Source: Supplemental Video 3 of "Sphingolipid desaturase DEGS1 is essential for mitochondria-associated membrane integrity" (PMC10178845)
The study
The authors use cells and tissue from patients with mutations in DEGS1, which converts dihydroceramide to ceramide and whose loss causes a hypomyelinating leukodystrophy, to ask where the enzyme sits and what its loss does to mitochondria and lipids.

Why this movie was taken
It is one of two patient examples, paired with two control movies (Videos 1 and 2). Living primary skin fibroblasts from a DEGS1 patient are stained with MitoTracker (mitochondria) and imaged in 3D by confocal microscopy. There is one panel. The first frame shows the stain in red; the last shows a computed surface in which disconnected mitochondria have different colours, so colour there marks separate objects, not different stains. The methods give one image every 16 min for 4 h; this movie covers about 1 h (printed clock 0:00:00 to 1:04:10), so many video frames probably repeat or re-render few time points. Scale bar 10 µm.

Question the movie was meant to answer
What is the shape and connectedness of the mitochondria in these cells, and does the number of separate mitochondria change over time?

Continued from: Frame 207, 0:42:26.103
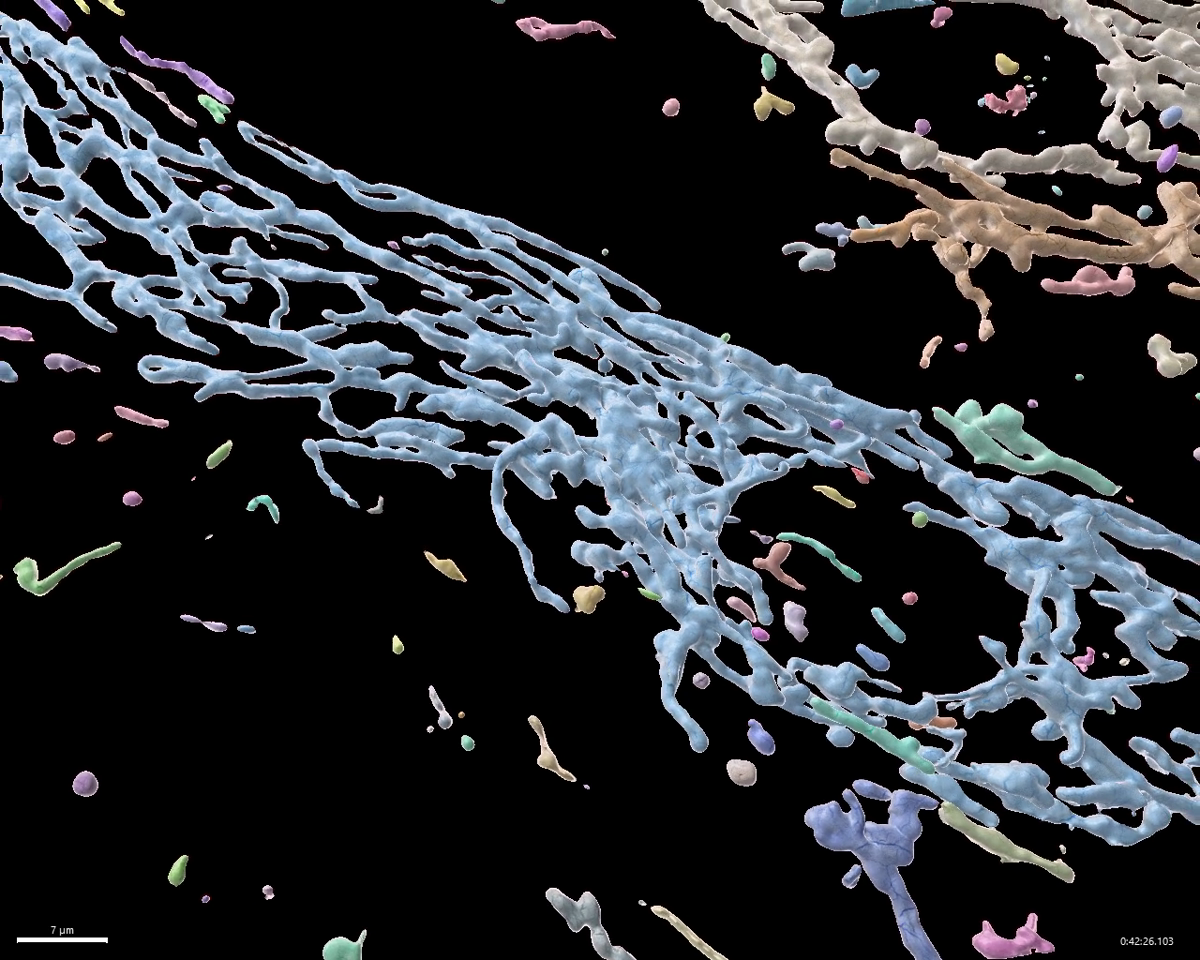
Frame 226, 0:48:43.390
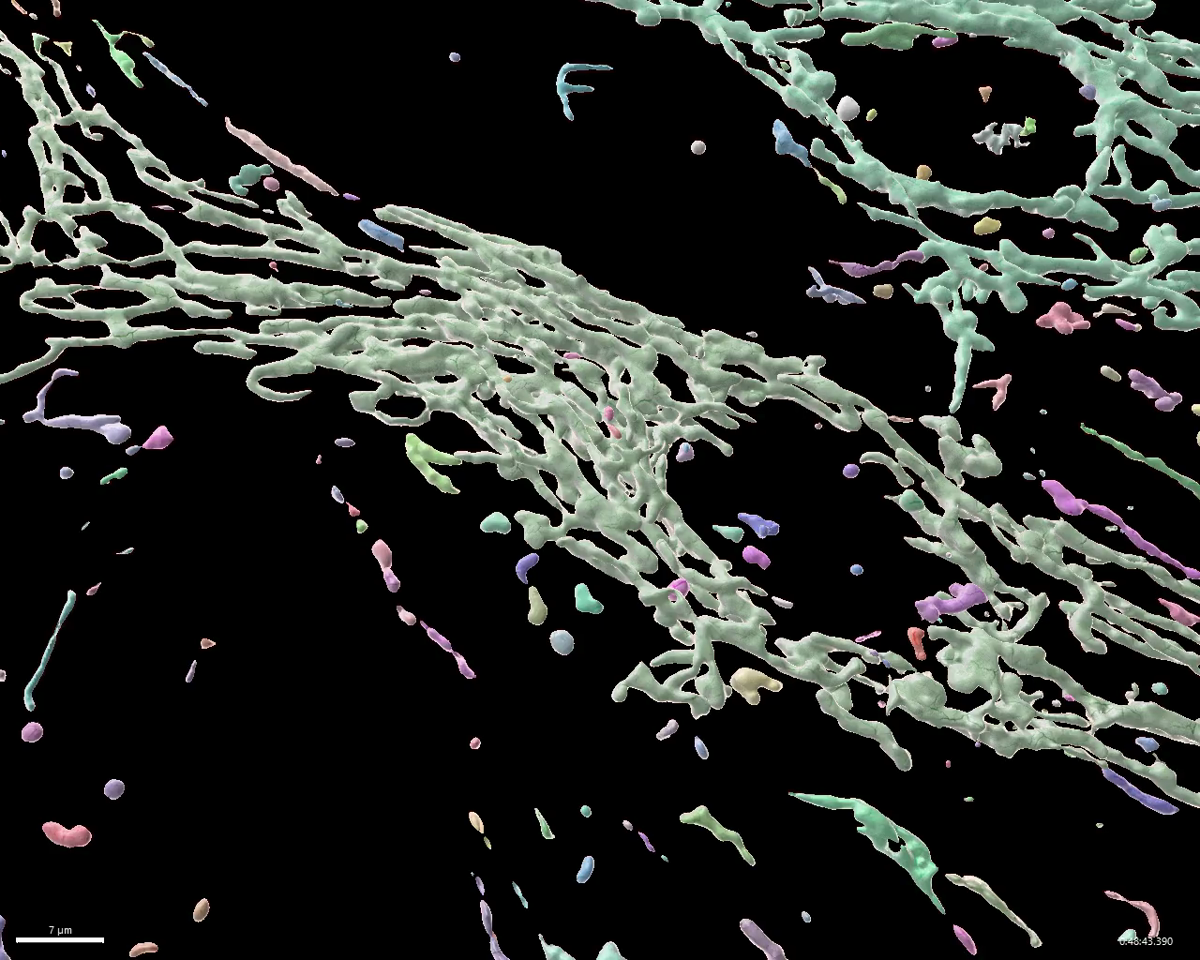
The patient's mitochondria have remodelled a third time, again probably over about 16 minutes, since the fourth volume has replaced the third on schedule. The clearest gain in connection is in the upper cell: the smaller branched network beneath its nucleus, scored apart from the main network in every earlier volume, now belongs to the same object, and a slender tubule crosses between them beside the nucleus. Fusion would explain this, but so would close contact or a thin bridge rising above the detection threshold.

The lower cell's network also remains one object. The detached branch facing the upper cell and the free mitochondrion along the nuclear margin are no longer recognisable as separate; similar limbs now belong to the network, so both may have fused or simply come into contact. Fewer pieces lie over the nucleus.

Other places look more broken. The long curved limb beneath the network is gone, with short, rounded pieces near its place, and further out several small pieces line up over about 17 µm, either fission products or mitochondria sharing a microtubule. Small pieces are more numerous overall, roughly 120 against 90 in a nearly matching view, even as the large networks join. The balance still looks like two-way exchange rather than progressive fragmentation.

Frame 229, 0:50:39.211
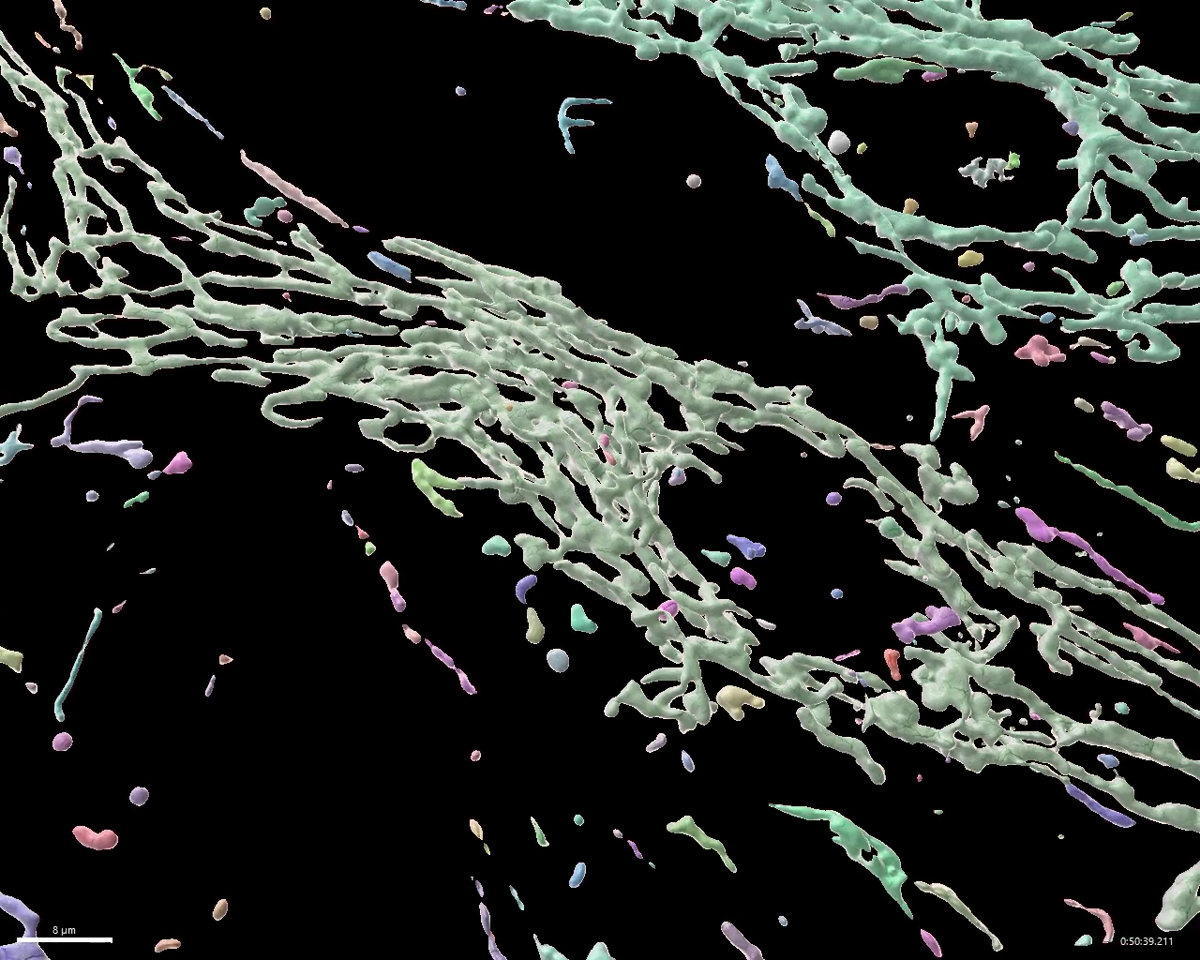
The mitochondria show no fusion, fission or transport in these two minutes. The detached branched pieces between the two cells and the line of small pieces below the lower cell's network keep their shapes and order, so the volume from about 48 min is probably still displayed. Extra pieces at the margins have only come into view as the field widens; they are not new fission products.

One place helps judge the count. A limb of the upper cell's network, roughly 10 µm long, points at a stubby branch of the lower cell's network and stops about 1 µm short, yet the two networks remain separate objects. If these are two cells, as the separate nuclei suggest, their plasma membranes should prevent the mitochondria from fusing, however close they come. The surface therefore respects a gap of that size here, but this does not test the tighter packing beside the nucleus, where unfused neighbours could still be merged.

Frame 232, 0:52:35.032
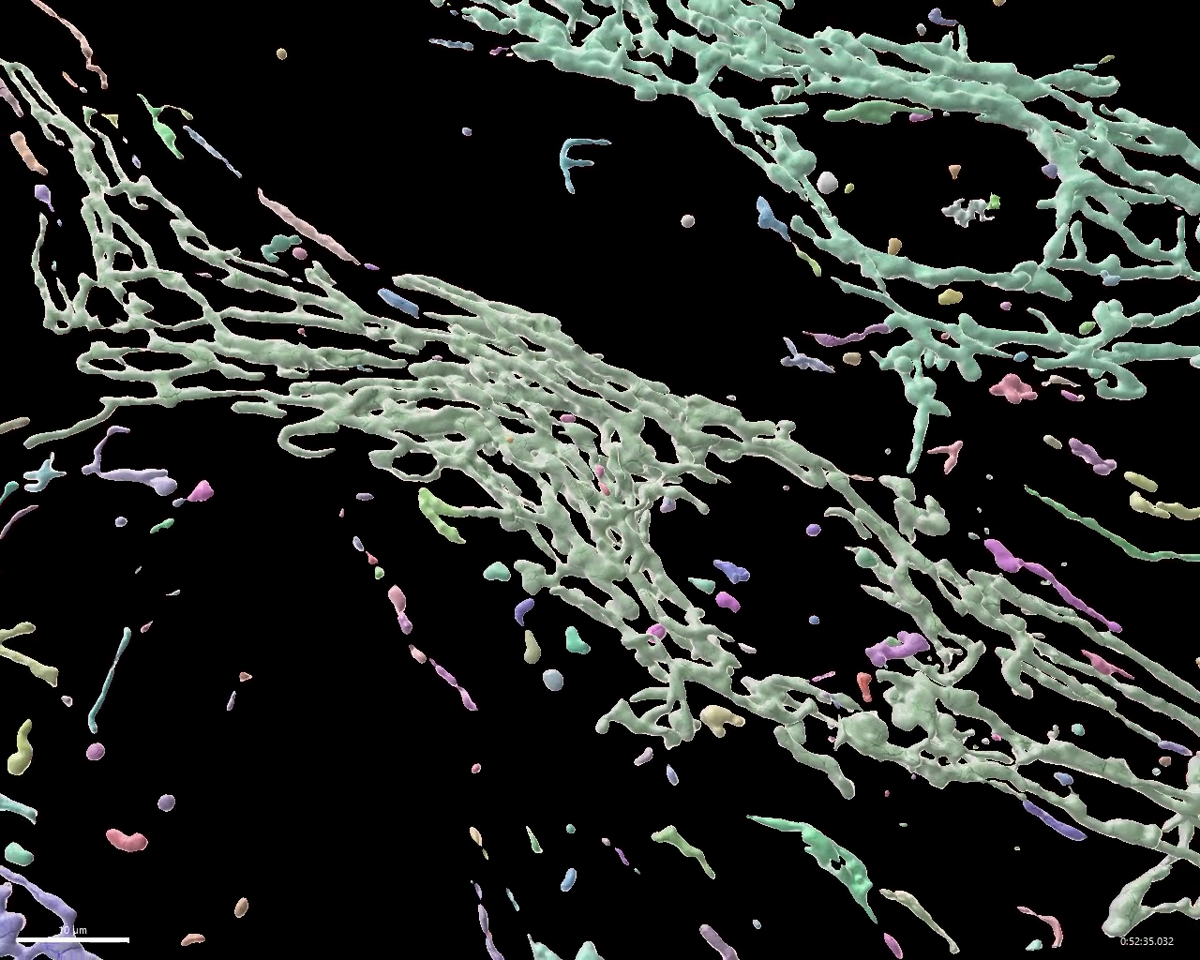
The mitochondria show no fusion, fission or transport in these two minutes. The limb of the upper cell still stops just short of the lower cell's network, and the line of small pieces below keeps its order, so the volume from about 48 min is probably still displayed. The next, due near 1:04:10, would be the last comparison this movie allows.

The widening field shows more of how these networks are arranged. A thick limb that looked isolated beyond the lower cell's nucleus now appears joined to that cell's main network by a branching stretch previously out of view, so this is not a new fusion. At the opposite end of the cell, a slender tubule proves to have a free tip, the sort of end that in other cells can be pulled along microtubules or fuse with a neighbour. A separate branched network also enters at the margin, probably in another cell, so some pieces near it may belong to that cell rather than have been shed from this network.

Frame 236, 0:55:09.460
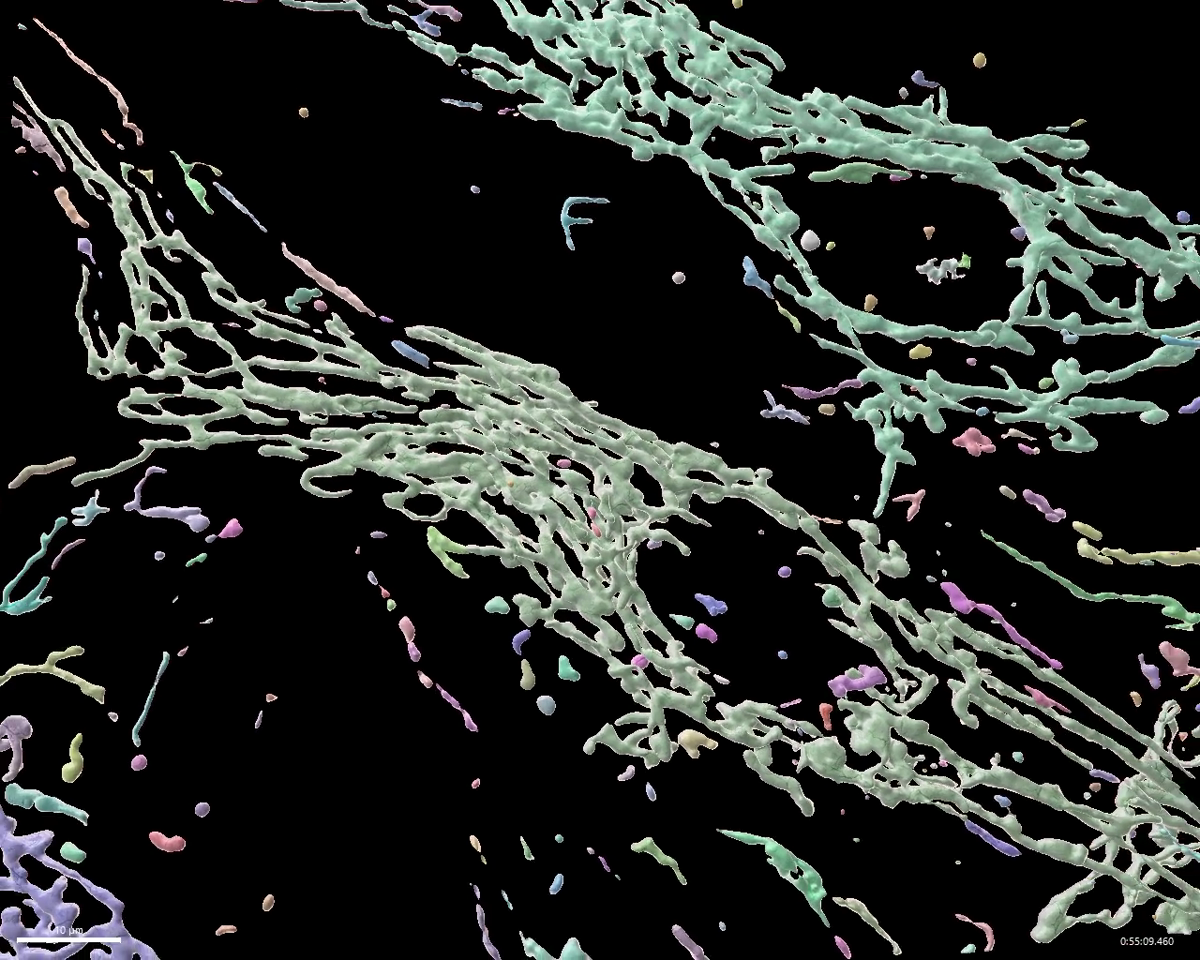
The mitochondria show no fusion, fission or transport in these two and a half minutes. The upper cell's limb still stops just short of the lower cell's network, and the pieces within both nuclear outlines keep their spacing, so the volume from about 48 min is probably still displayed.

The widening field now shows the upper cell's network continuing past its nucleus into a dense, cross-linked mesh. The lower cell's mesh likewise lies mainly to one side of its nucleus, perhaps where microtubules converge on the centrosome, although no microtubule label tests this.

The patch inside the upper nuclear outline remains ragged, unlike the smooth tubules around it, and is scored as at least two touching objects. Its persistence there across volumes fits nonspecific nuclear signal better than moving mitochondria, so this cell's count of separate mitochondria is probably slightly too high.

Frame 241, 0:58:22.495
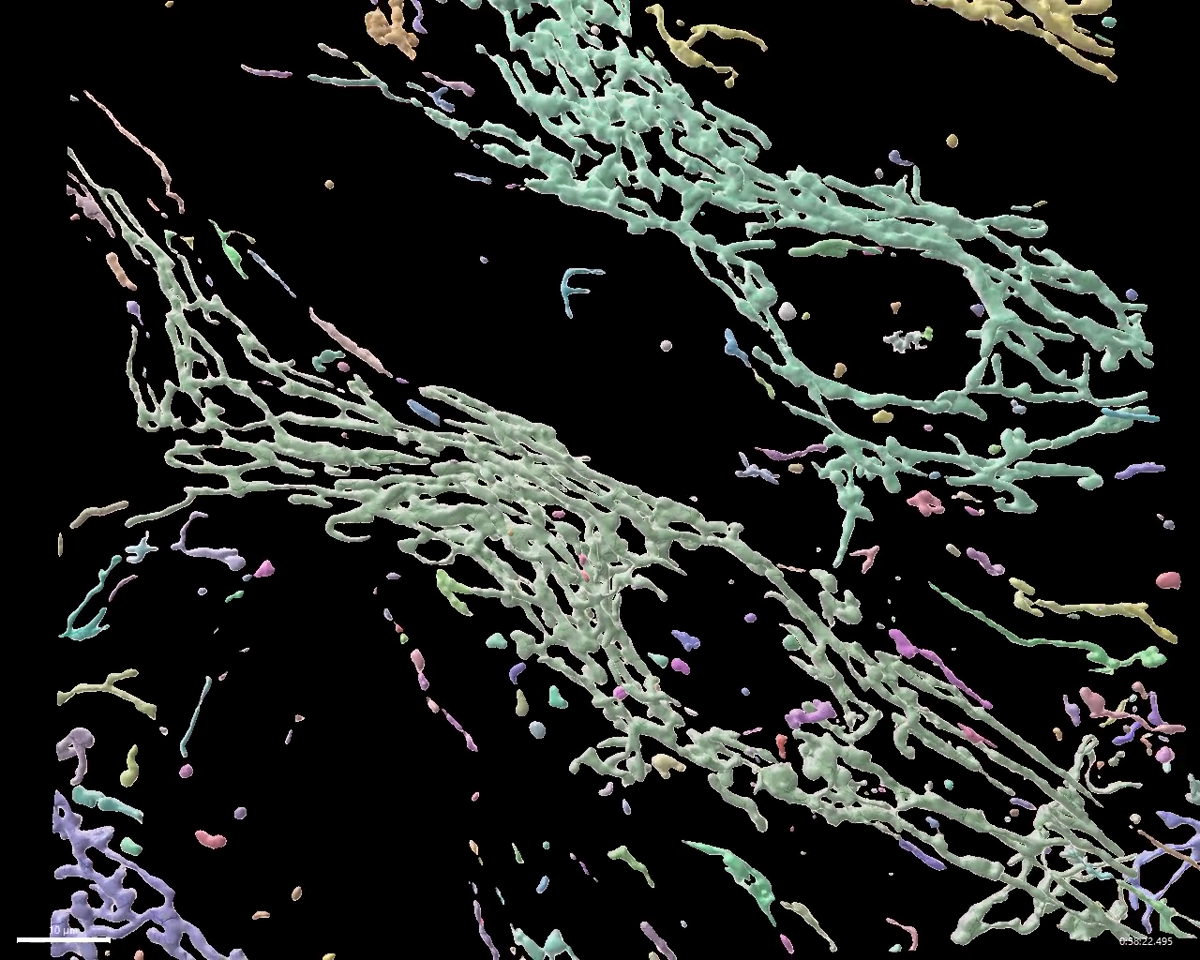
The mitochondria show no fusion, fission or transport in these three minutes. The free pieces around both nuclei keep their shapes and order as the view widens, so the volume from about 48 min is probably still displayed.

The wider view shows where sampling cuts these cells off. Beyond the upper nucleus, the network's limbs all stop along one straight boundary, and so does a rod lying against one of them but scored separately. These are probably cut ends, not free tips, and could connect outside the imaged volume. The lower cell's tapering end likewise meets the opposite boundary, so its network probably extends further than measured.

This matters for the smaller network beneath the upper nucleus: its limbs also reach that boundary, so it could have been joined to the main network beyond it even while scored as separate. The slender tubule that now appears to link the two lies beside the nucleus, well inside the volume, so drift across the edge is not needed to explain their joining in this volume. Counts are most trustworthy away from these edges.

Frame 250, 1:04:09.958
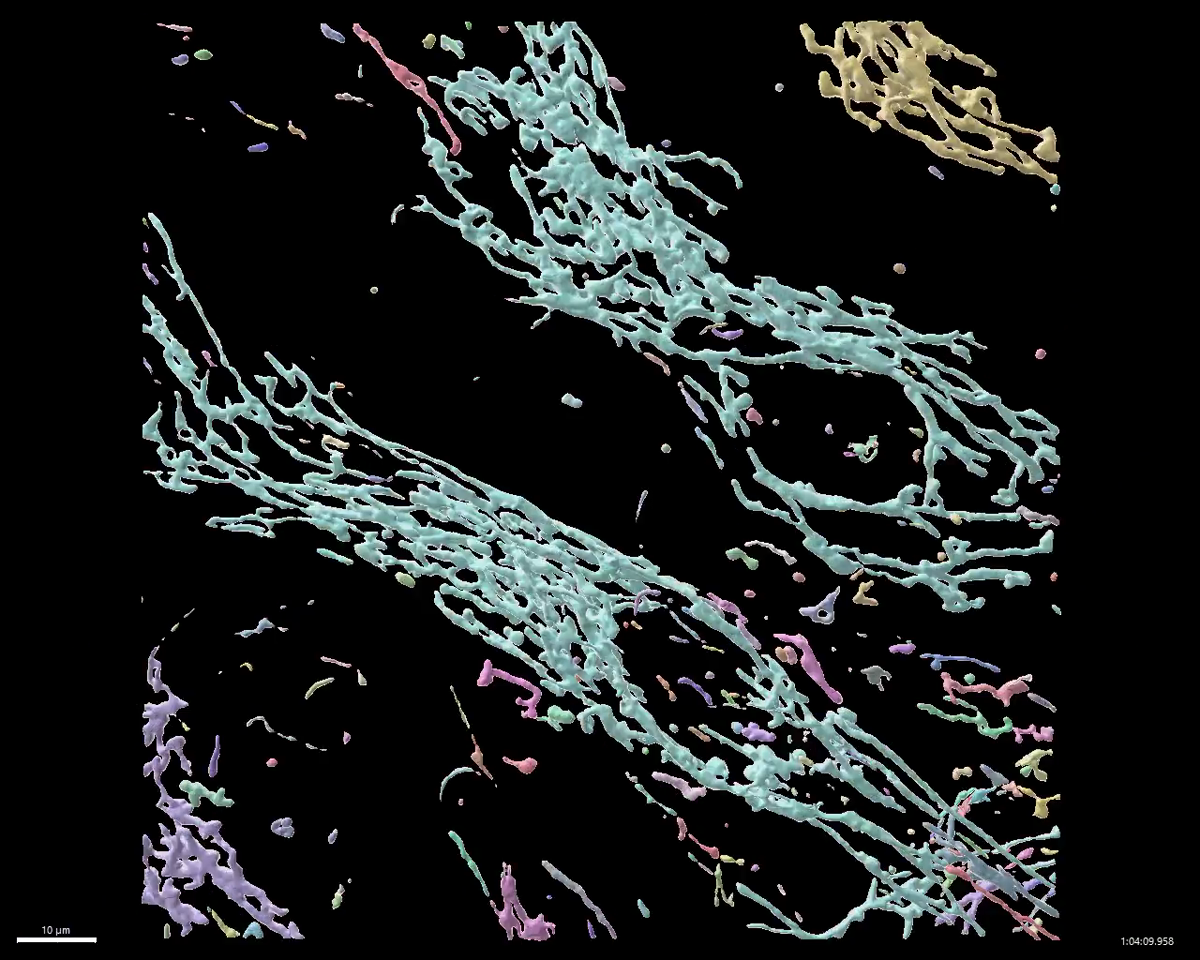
The patient's mitochondria have remodelled a fourth time, again probably over about 16 minutes, as the fifth and last volume has appeared on schedule. The clearest loss is beside the upper nucleus, where the tubule on the side facing the lower cell is now interrupted, with slender pieces nearby. This lies well inside the imaged volume, so fission is a better explanation here than at the edges, although a dimmer or sideways-shifted tubule could look the same. The network still passes around the far side of the nucleus, so cutting such a loop need not raise the count.

More short pieces cross the lower nucleus and the tapering end, yet long networks persist in both cells. Those networks now share a colour without a visible bridge; similar labels or a false merge are likelier than fusion between cells. The five volumes show continuing rearrangement without wholesale fragmentation, but a DEGS1 effect can only be judged against the controls.

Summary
In these DEGS1-patient fibroblasts, mitochondria remain mostly long, branched networks that are rearranged from one time point to the next. In other cells, motors move tubules along microtubules, fusion joins them and DRP1 cuts them. DEGS1 loss could alter this balance through membrane lipids, but the movie does not show that step.

Five distinct volumes appear, at 0, about 16, 32, 48 and 64 min; between them the clock runs over an unchanged volume. At 0 min, one surface object runs more than 100 µm through the lower cell, among many short pieces. By 16 min, the upper cell's main network is scored as two objects, although the break beneath its nucleus has closed. By 32 min, those two objects are one again, while the lower cell's parallel tubules are more bent and cross-linked and a branch about 14 µm long separates. By 48 min, the smaller network beneath the upper nucleus, separate until then, is scored with the main one. By 64 min, a tubule beside the upper nucleus is interrupted and more short pieces cross the lower nucleus, yet long networks persist in both cells.

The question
This movie answers it partly. Shape is clear: long networks coexist with separate rods and dots in the 0:00:00 stain and surface, and still do at 1:04:10. Connections change, as 0:16:20, 0:32:22 and 0:48:43 show, with apparent losses and gains. The count fluctuates: in nearly matching views just before and after each new volume, outlined pieces stay level at 16 min (73 and 73), rise at 32 min (70 to 88) and 48 min (91 to 120), and fall at 64 min (175 to 154). The near-complete field holds about 155 at the start and at the end, so there is no collapse into fragments. These are projected counts, in which overlap can split an object, and volume edges cut others. Surface errors matter too: at 1:04:10 both cells' networks share one label. Volumes 16 min apart give net change, not fusion or fission rates.

Counted the same way, the two control movies hold more pieces (about 220–330), and their largest covers 9–33% of the mitochondrial area, against 38–39% here and 43–54% in the other patient movie. These patient cells therefore look more connected than those controls, not less. With two fields each, and uneven cell density and staining, this cannot be assigned to DEGS1 without counts from all cells.

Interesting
First, the lower cell's tapering end holds a narrow, parallel bundle at 0 min but a broader, branched array by 64 min. The cell may be spreading or its microtubules splaying. The change in arrangement is fairly certain, the cause is not. Imaging tubulin and plasma membrane together every 10–30 s would test this.

Second, the area beside the lower nucleus, toward the field's edge, holds mostly short pieces at 0 min, but several longer ones lie there at 64 min. A neighbouring cell's mitochondria could be elongating, or drift may have brought in others. Confidence is low. A wider field with a membrane marker, plus photoactivated matrix GFP, would identify the cell and detect fusion.

Third, a faint, ragged patch stays within the upper nuclear outline throughout. It is probably nonspecific dye, perhaps in a nucleolus (moderate confidence). Similar faint patches lie within nuclear outlines in the second control movie, so it does not look specific to the patient. A nucleolar marker and a genetically encoded mitochondrial marker would test its identity.

